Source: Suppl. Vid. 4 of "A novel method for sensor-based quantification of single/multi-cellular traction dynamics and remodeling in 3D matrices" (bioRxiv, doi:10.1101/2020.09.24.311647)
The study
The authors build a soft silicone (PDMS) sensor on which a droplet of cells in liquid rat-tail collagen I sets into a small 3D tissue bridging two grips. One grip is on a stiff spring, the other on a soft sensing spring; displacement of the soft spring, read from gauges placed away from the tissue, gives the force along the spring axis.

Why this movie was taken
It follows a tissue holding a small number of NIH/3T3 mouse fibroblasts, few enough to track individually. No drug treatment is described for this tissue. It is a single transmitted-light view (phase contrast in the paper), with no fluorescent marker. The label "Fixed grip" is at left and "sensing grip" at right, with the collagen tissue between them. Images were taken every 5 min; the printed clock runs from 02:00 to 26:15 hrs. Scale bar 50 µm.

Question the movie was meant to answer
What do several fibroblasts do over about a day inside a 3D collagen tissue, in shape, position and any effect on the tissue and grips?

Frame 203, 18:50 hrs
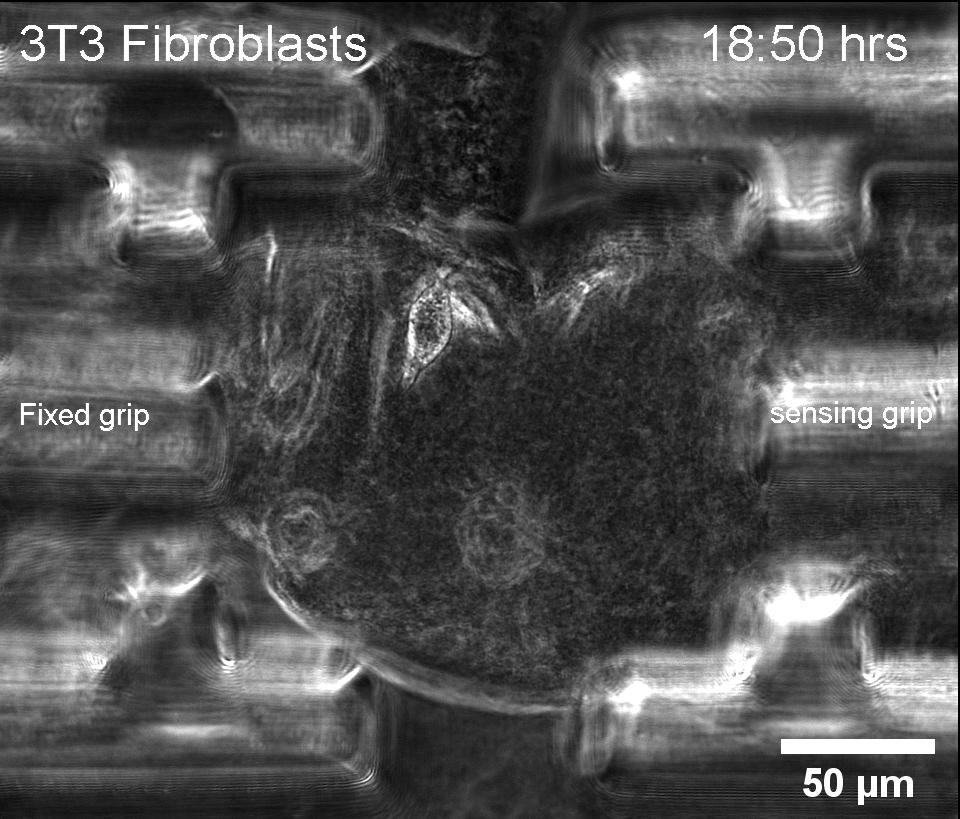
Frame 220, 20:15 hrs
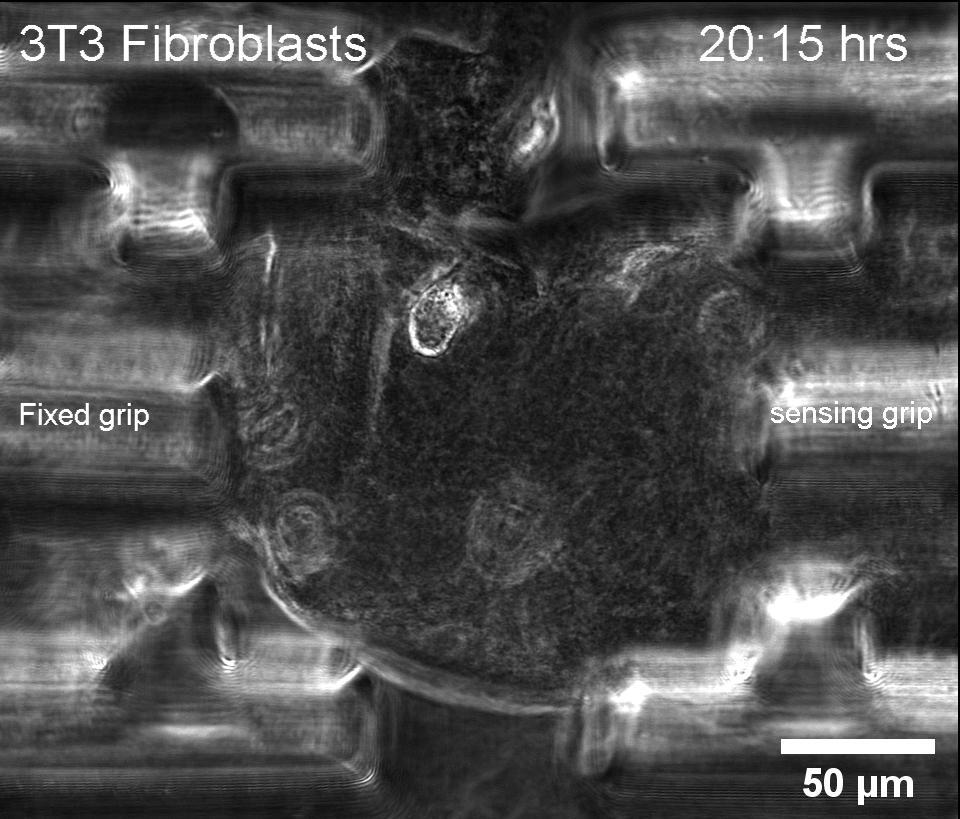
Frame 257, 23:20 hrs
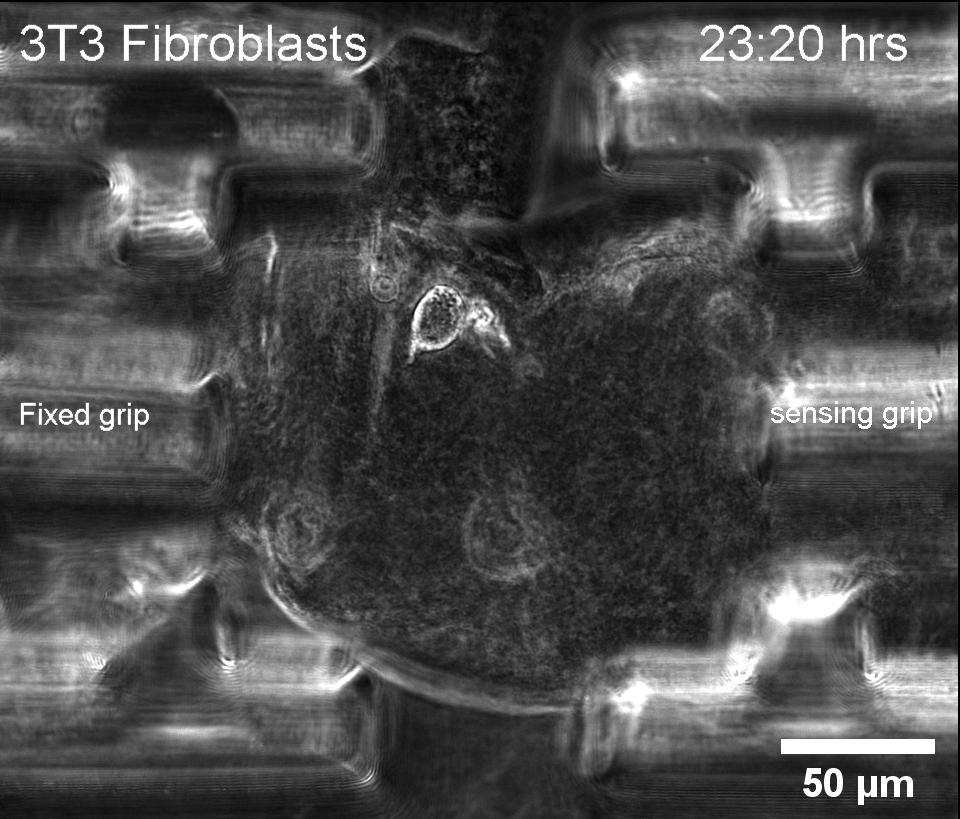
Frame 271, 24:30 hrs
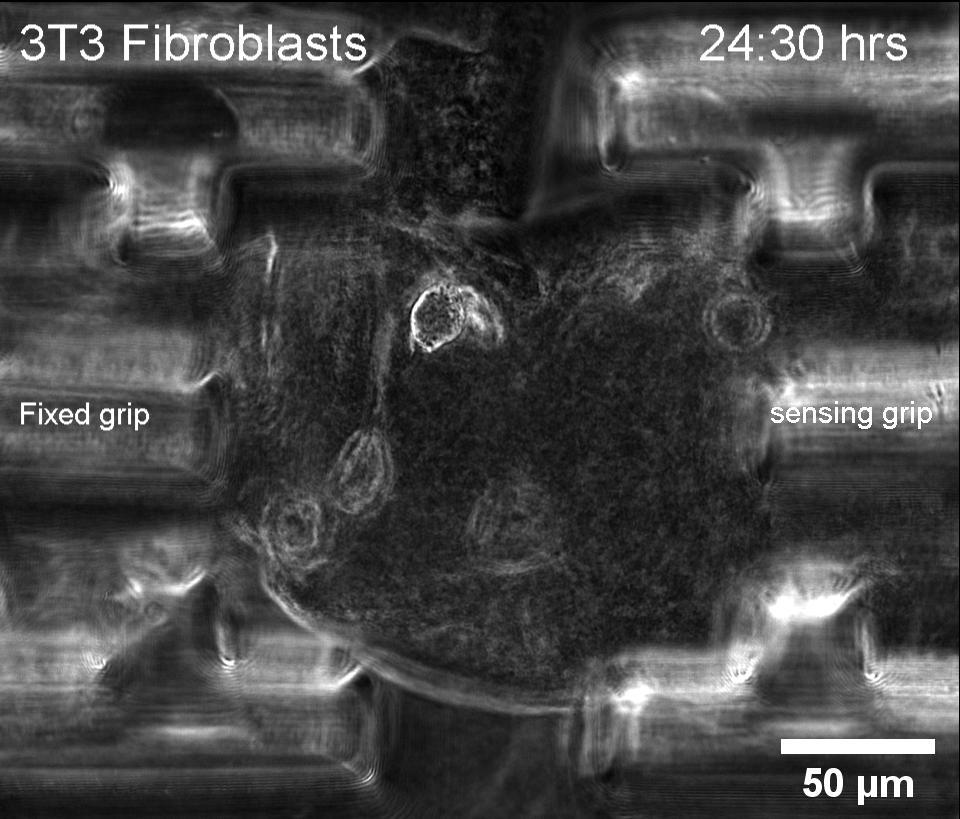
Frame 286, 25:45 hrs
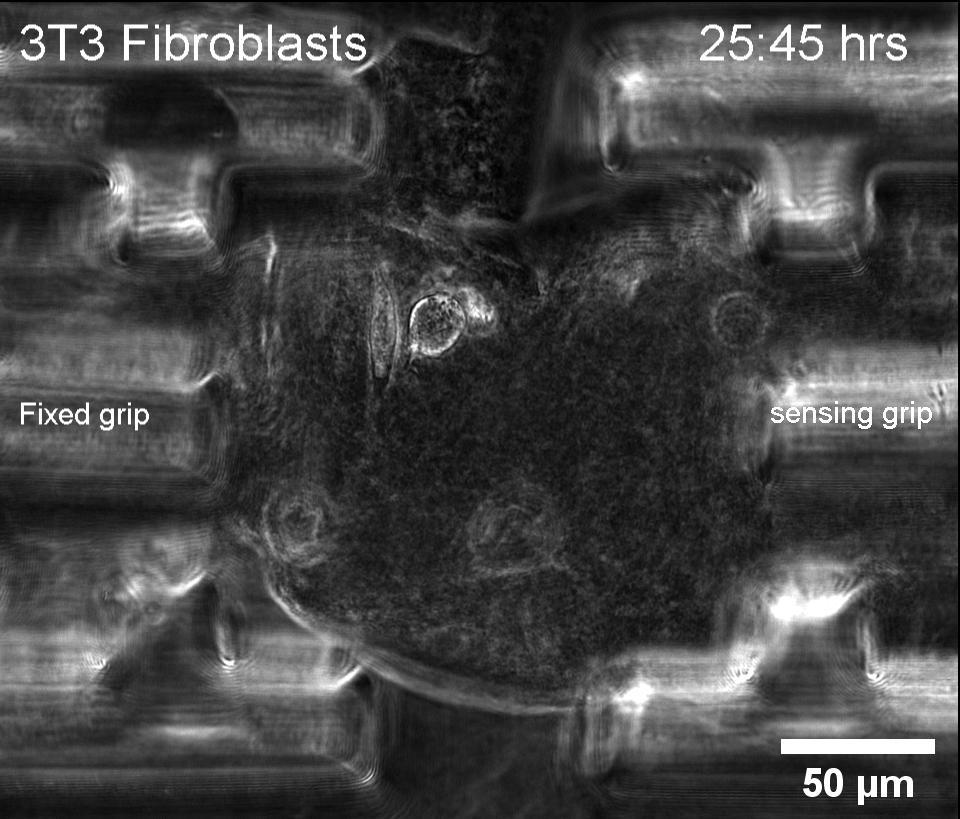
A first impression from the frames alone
Sensing grip moves inward while one cell spans the tissue edge along the spring axis, then partly recovers on release. Seen: the fold cell thins into a spindle (21:40-22:05) and by 22:30-22:45 reaches about 55 µm from the notch toward the sensing grip. The grip moves in about 1.1 µm by 22:30 and recovers about half when the notch end releases at 22:50. Folds at the far end move slightly the opposite way. Inference: this may be a traction event from one cell, with the unrecovered part due to plastic gel change, residual grip by the cell, or spring drift.

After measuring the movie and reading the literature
Cell bridge tugs the sensor; published force falls
In one event, the force-sensing grip of a tiny collagen tissue moved inward by about 1.1 µm while a fibroblast stretched to and across a notch, and moved halfway back as the bridge was lost, yet the paper's force curve for this tissue falls during the inward move and rises on release, the opposite of what its own formula predicts.

What is missing comes first. This is one event in one tissue. No cell was cut or inhibited, and I did not measure cell length every frame, so the cause of the movement is inferred from timing and place.

The movement itself is real. Between 21:10 and 22:40 the sensing grip moved 1.1 µm toward a still fixed grip, about eight times the frame noise; half came back around 22:50. Four sensing-side features agree and a synthetic shift was recovered.

The inward motion began slowly before the fold cell had thinned. The fast part began at about 22:05, when the tip of the spindle reached the notch, and ended when a strand across the notch disappeared between 22:45 and 22:50. That outward step is the largest three-frame step in frames 33-283, but the single-frame step ranks only 14th of 254, and excursions of similar size occur elsewhere.

Most of the fast shortening lies across or left of the notch: gel on its left stayed or moved right, gel just right of it moved with about two thirds of the grip's travel. About a quarter of the shortening lies between notch and grip. A single cell contracting along that edge therefore explains only part. I infer a chain across the notch: the fold cell on one side, a newly arrived cell and the cluster on the other. Which of them pulled cannot be told from transmitted light.

The paper plots the event in Fig. 5A with the opposite sense. Force falls from 26 to 17 nN as the grips approach and rises as they part; by-eye values follow grip separation at r=+0.945, and their changes at +0.705, at one frame lag. By the paper's definition, approaching grips mean more force (Fig. 1). Vid. 2, the other 3T3 tissue, points the same way but less firmly (r=+0.86 in the inset at the best lag; weaker over longer spans). The CAF tissues have the expected sign: r=-0.995 in Vid. 3, and in Vid. 5 the grips part with Y-27632 and approach after washout. So 2 of 4 tissues are reversed. A sign slip in the 3T3 analysis is the simplest account, but the gauge images that would decide it were not available.

Pulling and relaxation on detachment are known for cells in collagen (PMC9098560; PMC2764386), so the biology is a new case of a known kind. The more useful result is the warning about the 3T3 curves. Next: recompute Figs 4A and 5A from the raw gauges, and cut or inhibit such a bridge in a repeat.

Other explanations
1. Cells left of the notch (cluster, or the newcomer present at 238-250) pulled; the fold cell was a passive tether or bystander: about 25%. For: most shortening is left of or across the notch. Against: timing of strand formation and loss.
2. Spring drift or wander with a coincident cell shape: about 15%. For: comparable excursions elsewhere, slow start before elongation, single-frame release step only 14th of 254. Against: local convergence and recoil at the notch.
3. Registration or focus artefact: under 3%. Right-side features and distant gel agree, the left side is still, and the force plot, which Methods say comes from separate gauge images, shows the event at the same time.
4. The authors' plot read literally, a fall in traction at 22:35: about 3%. It needs grips that approach while tension falls, against Lc = L0 - dc and F = Ks*dc.
For the reversed sign: a direction-convention slip is the simplest cause but is untested. Swapped grip labels or a mirrored image would not change separation. Gauge motion that differs from grip motion, or a baseline effect, cannot be excluded without the gauge images.

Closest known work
Nearest opened: PMC9098560 (keyword passages): bladder cancer cells in 3D collagen pull fibres, and fibres relax at the rear after detachment. Same: pull then relaxation on detachment. Differs: fibre displacement at 10 min steps, no force sensor, other cells.
PMC2764386 (keyword passages): fibroblasts in 3D collagen with simultaneous imaging and force monitor; force linked to local protrusion and retraction. Differs: no single bridge-and-release event in the passages read.
PMC6478854 (keyword passages): contracting myofibroblasts on collagen displace the gel far away. Differs: no bridge, no sensor.
PMC4499882 (abstract only, not opened): tensile pulling by invading cohorts.
Left as new: one example of the event read against grip motion and local gel motion, and the mismatch of sign with the published 3T3 curves. No comment on that sign appeared in the searches, which cover only titles and abstracts in part of PMC; the journal version of the source paper was not found there.

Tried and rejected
Rejected: registration or focus artefact (right-side features and gel agree); labels or mirroring as cause of the sign (separation is unaffected); wrong sign in my code (synthetic shift; Vid. 3 gives the expected sign with the same code).
Weakened, not rejected: one-cell contraction between notch and sensing grip; about a quarter of the fast shortening lies there. My first report said no convergence there; that was too strong.
Not decided: permanent gel change; recovery reaches 86% by 262-266 but drift could supply that.
Not used: Vid. 2 left box L1 and early right-grip tracks (jumps); the separate R1 box gives only r=0.14-0.18 over the long run at lags 0 to 4, because of early mis-tracking.
Not done: fold-cell length in every frame and its cross-correlation with the grip; search for bridge events in other movies; a test of each comparable excursion against cell shape.

